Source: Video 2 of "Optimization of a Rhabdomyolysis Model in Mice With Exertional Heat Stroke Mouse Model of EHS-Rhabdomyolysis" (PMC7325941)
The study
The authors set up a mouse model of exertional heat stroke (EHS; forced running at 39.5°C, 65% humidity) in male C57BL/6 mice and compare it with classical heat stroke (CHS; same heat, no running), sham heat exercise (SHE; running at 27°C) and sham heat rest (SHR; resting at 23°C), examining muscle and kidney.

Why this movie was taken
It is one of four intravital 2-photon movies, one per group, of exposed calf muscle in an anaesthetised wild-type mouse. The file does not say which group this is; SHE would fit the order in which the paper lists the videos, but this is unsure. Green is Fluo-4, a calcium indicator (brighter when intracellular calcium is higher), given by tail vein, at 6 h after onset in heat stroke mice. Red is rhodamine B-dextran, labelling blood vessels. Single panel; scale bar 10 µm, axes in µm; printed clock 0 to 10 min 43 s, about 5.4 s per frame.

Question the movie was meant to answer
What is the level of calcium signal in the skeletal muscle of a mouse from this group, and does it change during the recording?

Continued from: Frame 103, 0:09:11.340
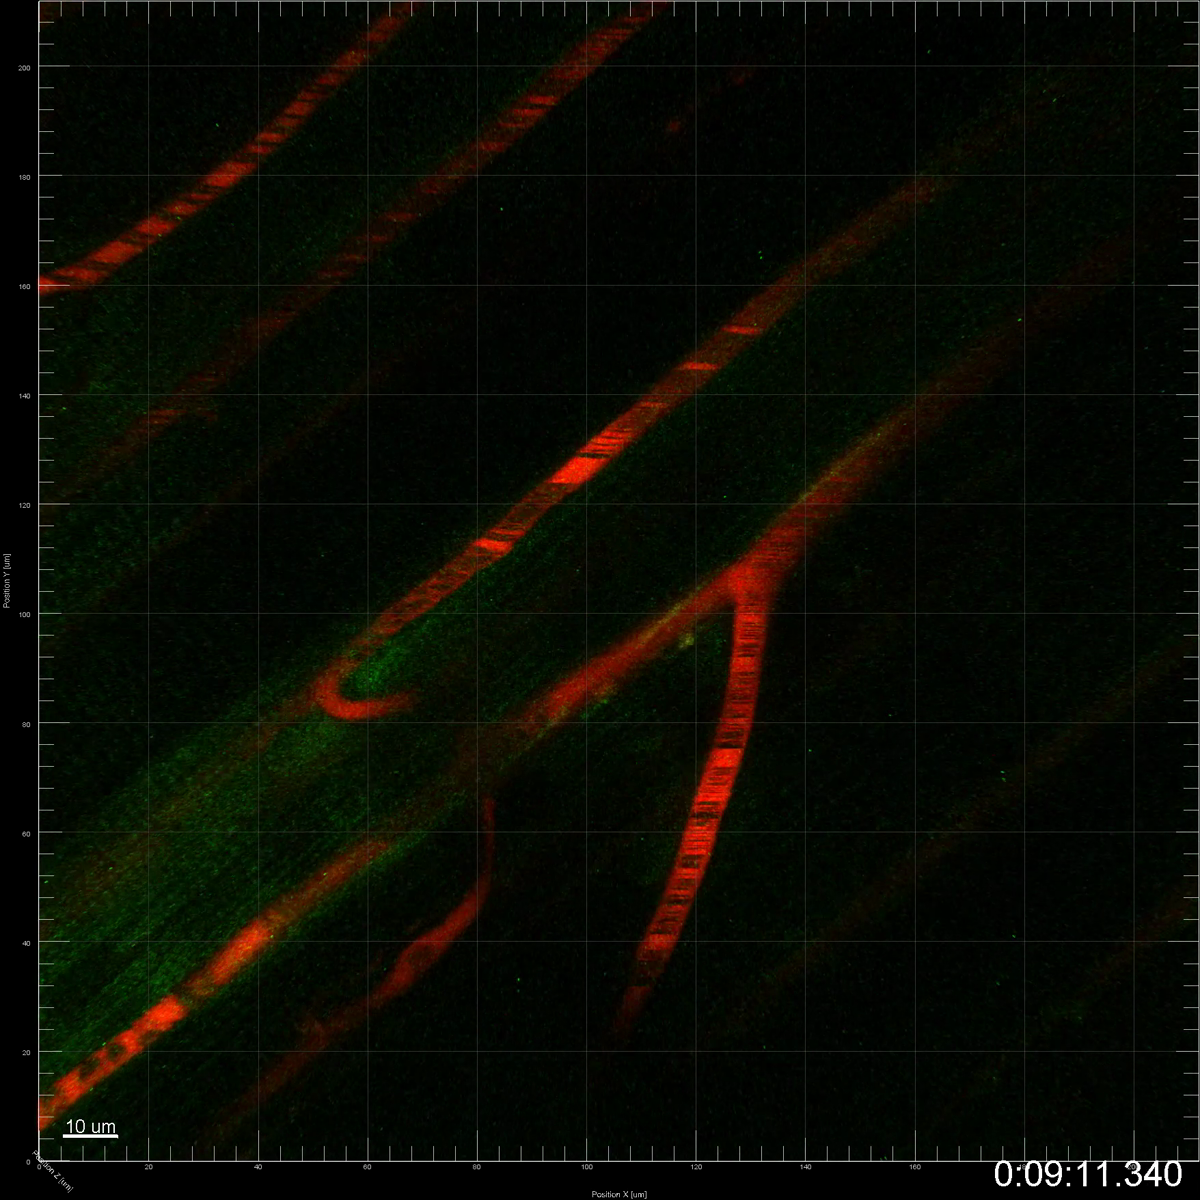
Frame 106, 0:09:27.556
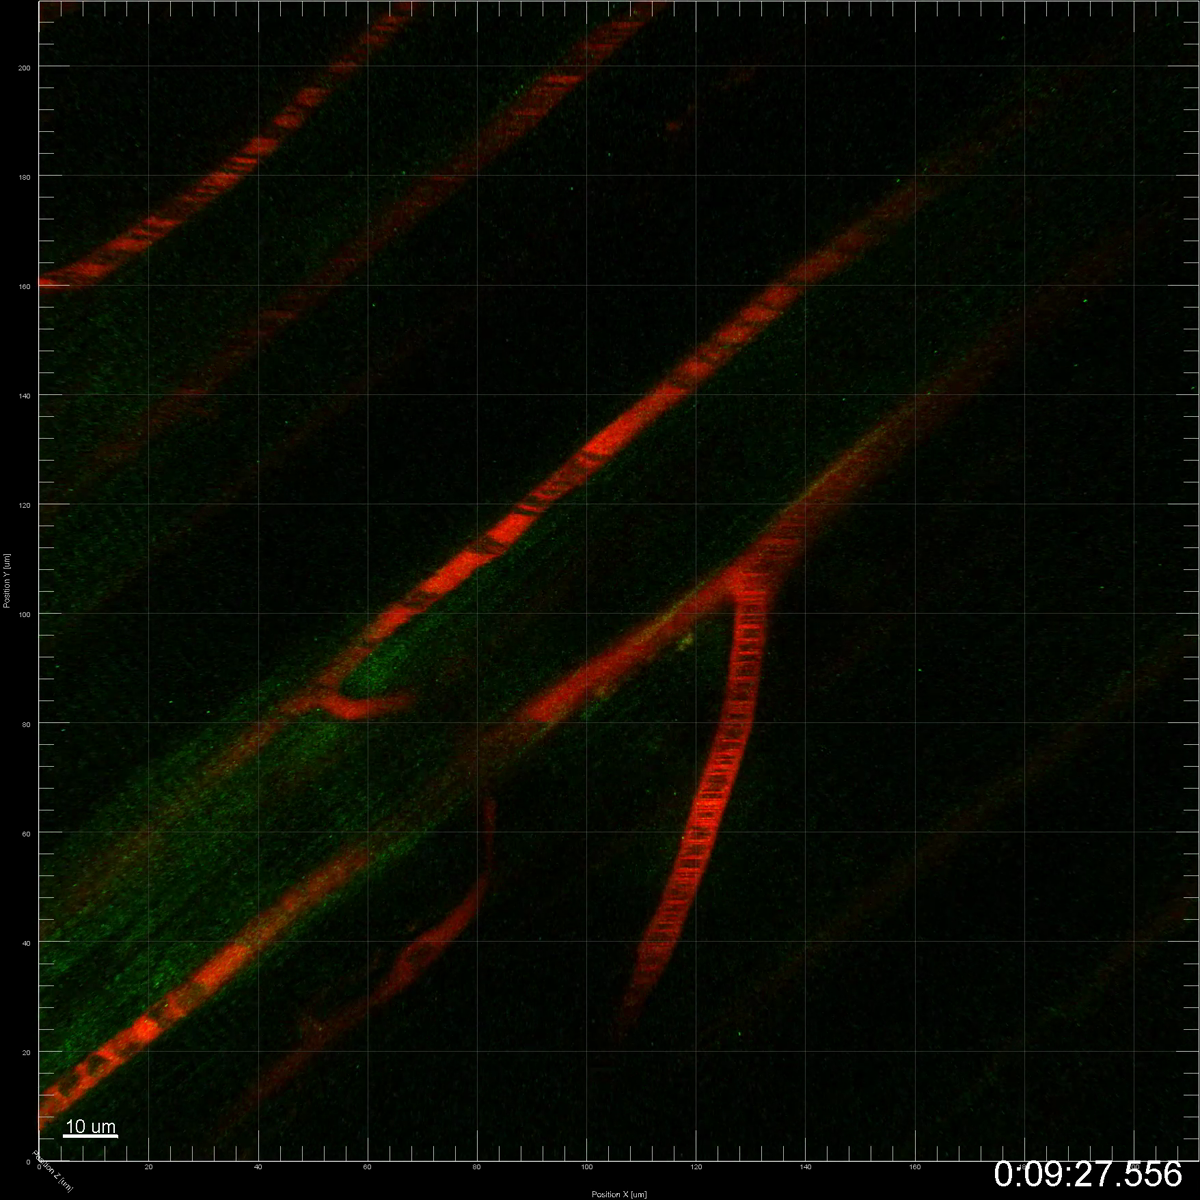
The lower capillary stays nearly stalled, its blood still creeping away from the steep side-branch junction. The plasma front approaching the cross-branch has sharpened to a blunt edge and gains only about 5 µm in the last 11 s. Beyond the cross-branch, the bright plasma segments also shift several micrometres farther away, with their cell-sized gaps still visible. Similar slow shifts on both sides suggest one connected column of packed cells and plasma being pushed along, limited by resistance farther on or by weak driving pressure.

The cross-branch still holds its smooth plasma plug, so its stall has lasted about 50 s. Meanwhile the central capillary goes from crowded cells to long plasma stretches with separate slanted shadows, yet no cells stream into the plug. Changing red-cell supply in the central vessel therefore does not restart this link. The steep side branch stays finely striped.

Fluo-4 near the branch point remains low, so the fibres show no calcium response to the prolonged local stall; neighbouring capillaries probably still supply them with oxygen.

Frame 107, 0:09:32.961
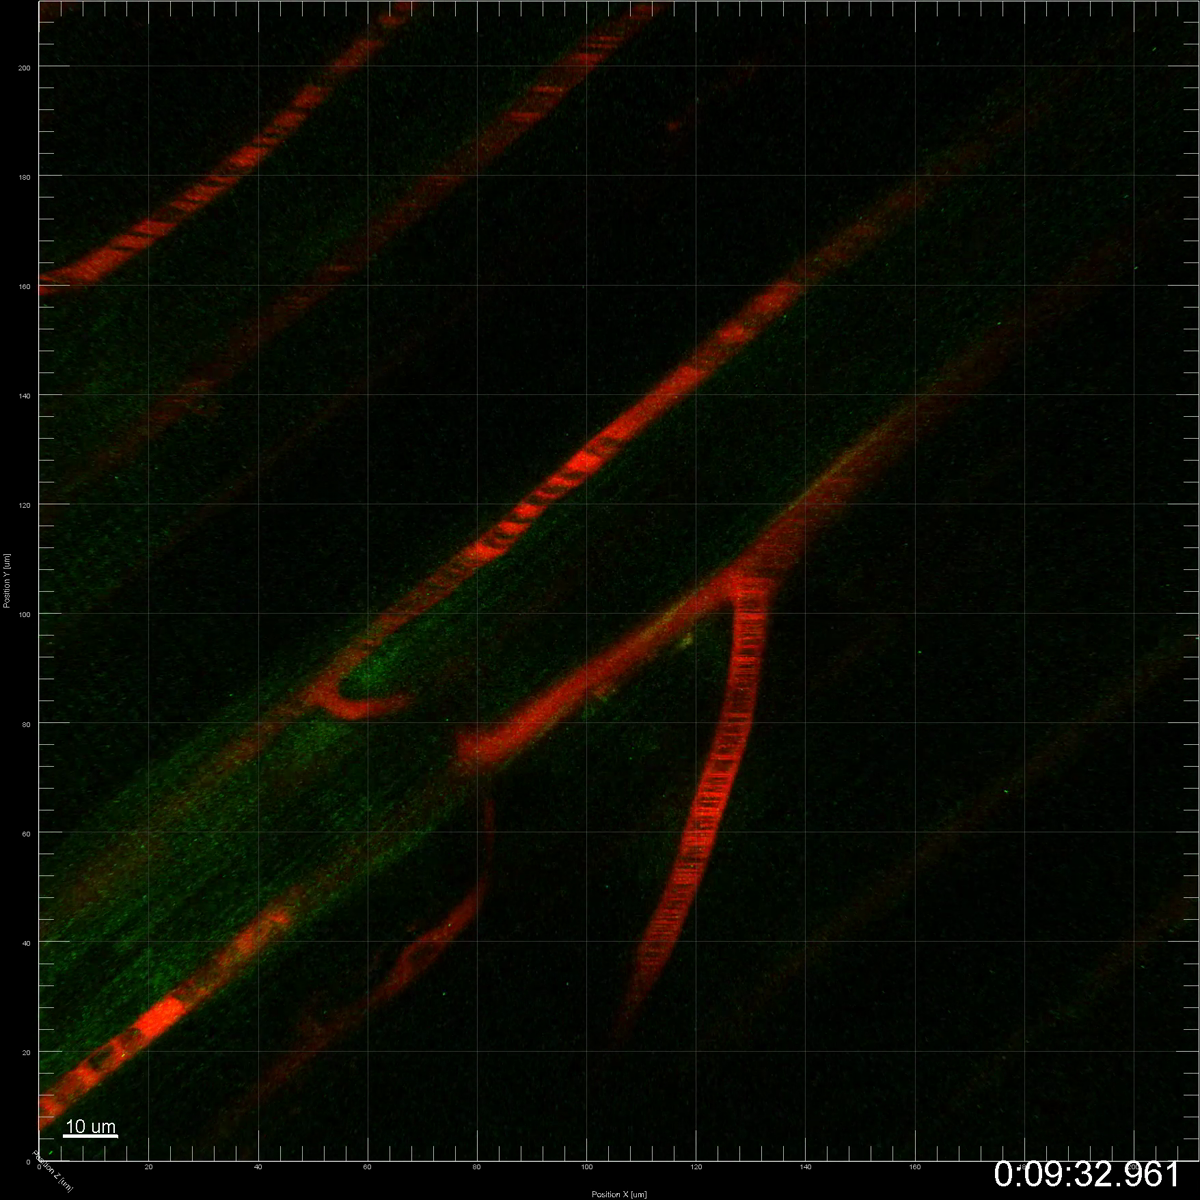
The lower capillary's stalled blood is starting to move again. Its plasma front, which gained only about 5 µm over the previous 11 s, advances roughly 12–14 µm in one scan and reaches the cross-branch junction. The plasma segments beyond the junction shift about as far in the same direction, and the dark stretch between, probably packed red cells, keeps nearly the same length. This supports my idea of one connected column pushed as a unit, and suggests that resistance ahead has eased or driving pressure has risen. At about 2–3 µm/s, it is still far below normal capillary flow in other work.

Plasma bulges slightly into the cross-branch's lower mouth, but the plug at its central end stays smooth, so the link has not reopened. The central capillary carries more closely spaced cells near that junction. A cell-sized gap in the thin connecting capillary has stayed in the same place since about 8:28 and may be a stationary cell.

Fluo-4 near the branch point does not change beyond scan noise, with no calcium response as movement picks up.

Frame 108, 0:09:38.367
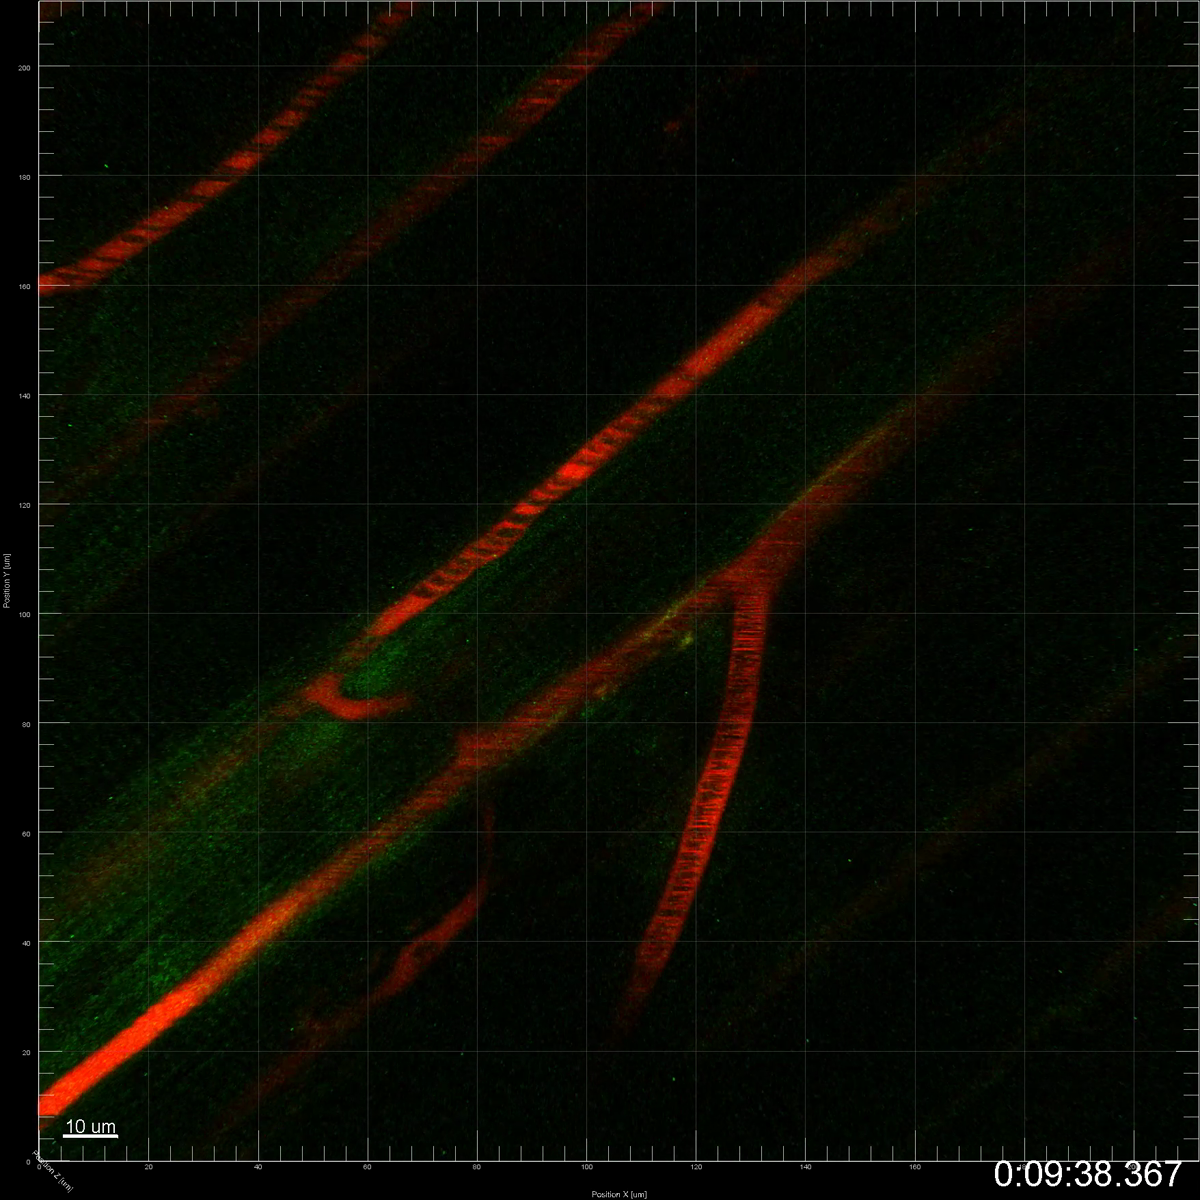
Flow has broken through in the lower capillary, ending a stall of about a minute. The dark stretch of probably packed cells and the cell-sized gaps beyond the cross-branch have left view within one scan. If that column left intact, its rear travelled about 100 µm, around 20 µm/s or more compared with about 2–3 µm/s before. Smooth plasma now fills the far end, perhaps the plasma that had been advancing behind it, and fine cell streaks follow from the steep side branch past the junction. Resistance ahead, or the driving pressure, has probably changed abruptly.

The cross-branch has not recovered: streaks reach its lower mouth, but the plasma plug at its central end is unchanged. Clearing the lower vessel alone therefore does not reopen the link. The cell-sized gap in the thin connecting capillary still does not move.

Fluo-4 near the branch point does not change beyond scan noise, so the fibres show no calcium rise as flow returns.

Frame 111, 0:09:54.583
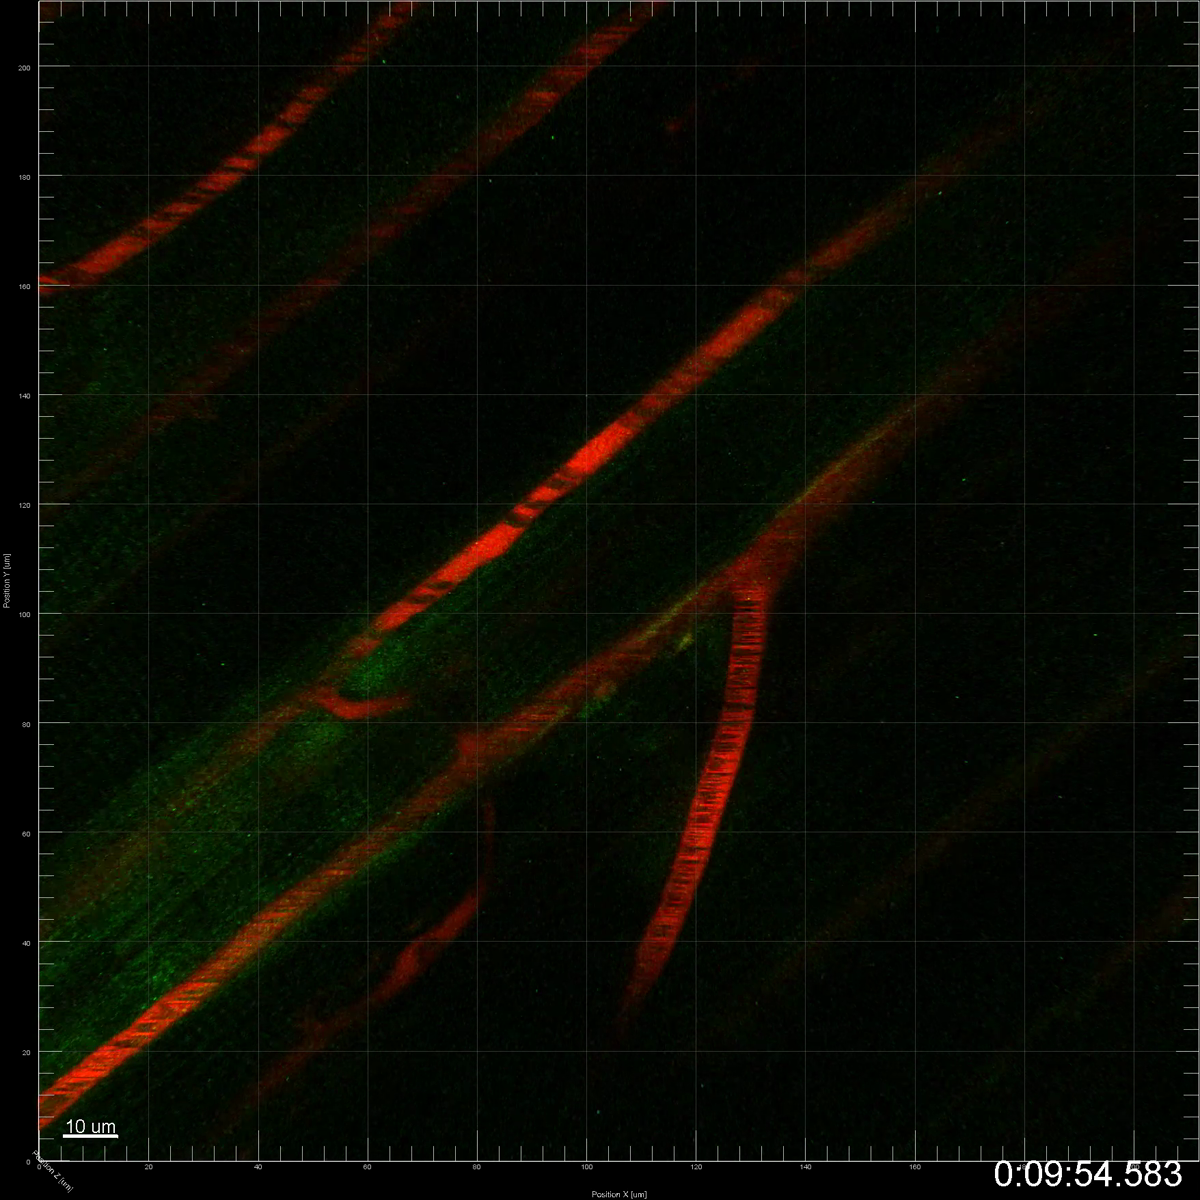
The lower capillary has regained sustained flow, whereas the cross-branch remains stagnant. Within one scan of the breakthrough, red-cell streaks replace the smooth plasma at the lower vessel's far end, and they persist there for the rest of the interval. Its blockage or loss of driving pressure was therefore temporary.

The cross-branch still holds smooth plasma near the central junction, now for about 75 s. The central capillary alternates between plasma-rich and cell-rich spells, and neither type sends streaming cells into the link. With flow on both sides, a small pressure difference between its ends is a likely reason, though packed cells out of focus could also hold it closed. At 9:43, a dark run and bright plasma appear on nearly the same scan lines in the steep side branch and the lower capillary, as they did before the stall. The two vessels are again sharing one fast stream. The possible cell in the thin connecting capillary stays stationary.

Fluo-4 in the brighter fibre keeps to its slow trend through reperfusion, with no step when flow returns.

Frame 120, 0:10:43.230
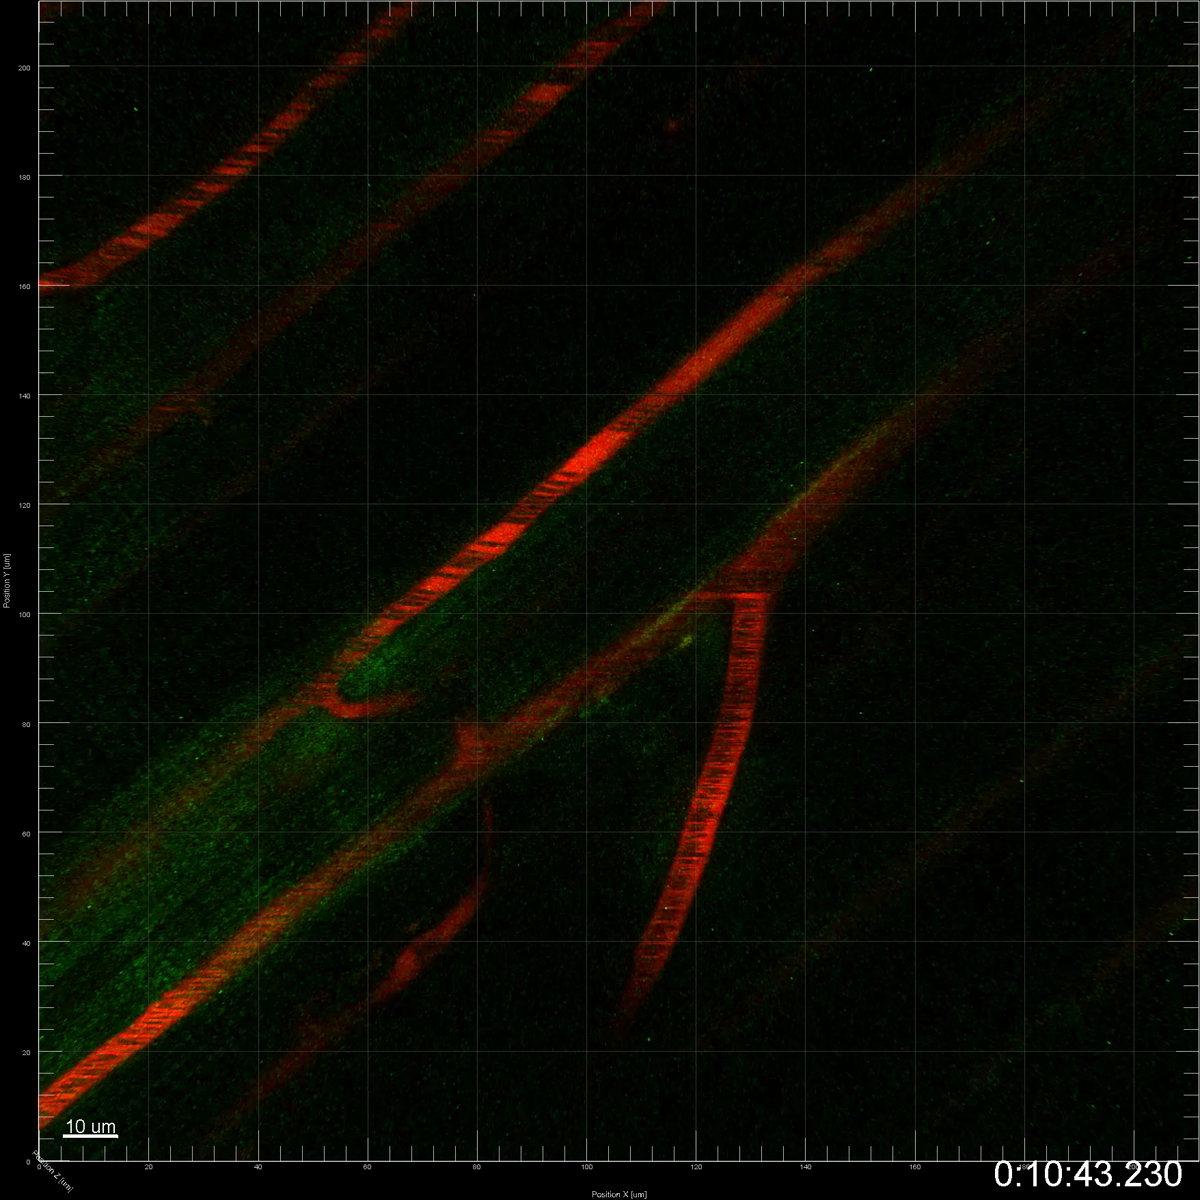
The network ends the recording with blood moving through its main capillaries, while the cross-branch stays stagnant. Smooth plasma still sits at the central end of the link, now for about two minutes, although streaming cells pass both its ends. Persistent weak pressure difference remains likely, but hidden packed cells are possible.

Brief, sharp-edged dark runs and plasma segments interrupt the cells in the steep side branch and lower capillary at 10:05, 10:10 and 10:16. Each time they fall on nearly the same scan lines in both vessels, so cell trains and plasma slugs again pass quickly through the connected pair. The possible cell in the thin connecting capillary shows no clear advance.

Over nearly 11 min, Fluo-4 in the brighter fibre has climbed gradually to about 30% above its starting display level, at roughly 3% per minute, without a wave, a step or any rise in the darkest fibres. It did not speed up during the stall. The sarcomere stripes stay about 2.9 µm apart, so this fibre has not shortened. Slowly rising calcium, dye still loading, or a focus shift could each produce the climb, since the tissue also drifts slightly and the stripes sharpen. Uncalibrated Fluo-4 cannot establish the absolute level or identify the group.

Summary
Skeletal muscle fibres keep resting calcium low because SERCA returns it to the sarcoplasmic reticulum, while capillaries along the fibres deliver oxygen for the ATP that these pumps need. Here Fluo-4 stayed low in most fibres. One fibre segment, around a capillary branch point, was brighter from the start and rose gradually, by about 30% in displayed signal over 10 min 43 s. No wave or sudden rise appeared.

The blood flow was more changeable. Red cells and plasma alternated unevenly in perfused capillaries. The cross-branch first slowed from 2:42 to about 4:03, with creeping, compact cells, then recovered. From 8:22 flow faltered again in the cross-branch and lower capillary. After a short recovery in the link, the lower capillary's column crept for about a minute, sped up at 9:32 and broke through at 9:38. The cross-branch kept a plasma plug at its central end from 8:38 to the end, although neighbouring vessels flowed. Dextran showed no obvious leak. The Fluo-4 trend showed no step at any of these flow changes.

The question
Calcium signal was low in most fibres, with one modestly brighter segment. That segment's displayed Fluo-4, above background, rose by about 5% by 1:58, 20% by 6:34, 27% by 9:11 and 30% by the end, roughly 3% per minute; another fibre at the field's edge rose somewhat too. The darkest fibres did not change, so laser power or detector gain is unlikely. The rise is too gradual to notice between neighbouring scans. Sarcomere stripes stayed about 2.9 µm apart, so the fibre did not shorten.

The movie answers the question partly. The slow rise in signal is clear, but its meaning is not: calcium, continuing dye loading or focus could each cause it. The tissue drifts by a micrometre or two and the stripes sharpen, so a focus shift is a real possibility. One other movie of the set shows a similar rise in its brightest tissue and another stays flat. The absolute level is unknown because Fluo-4 is not ratiometric, and pulses shorter than 5.4 s could be missed. Two of the other movies are similarly dim and one is much brighter, but without known matched settings this cannot identify SHE.

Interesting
1. The cross-branch was slow twice, and stayed stagnant for about two minutes at the end, the last minute after the lower capillary had recovered. Its ends may have nearly equal pressure, or packed cells, a leukocyte or a constricting pericyte may block it. The stall is well supported; its cause is not. Fast line scans, z-stacks and leukocyte and pericyte labels would separate these.

2. Fluo-4 showed no extra rise beside a capillary stalled for about a minute; the slow climb was, if anything, slower then. Neighbouring vessels may have kept the fibres oxygenated. I am moderately sure of the lack of response, but not of this explanation. Combining oxygen imaging with occlusion of one or several capillaries would test it.

3. Short dark runs next to plasma slugs crossed the steep side branch and the lower capillary on nearly the same scan lines about twenty times, with the offset tending to grow farther from their junction. One fast stream through both vessels explains this well. A leukocyte with red cells queued behind it is a possible source of each run; a leukocyte label would test that.

4. The granular perivascular bodies fade to about a third in the dextran channel, while the brightest stays in place and keeps its signal in the Fluo-4 channel. Bleaching of a red-emitting autofluorescent material fits better than the cells moving away, though a focus shift may contribute. A thin line along the nearby capillary wall becomes slightly clearer in Fluo-4; it could be endothelium or a pericyte. Macrophage and pericyte reporters and a dye-free control would help.

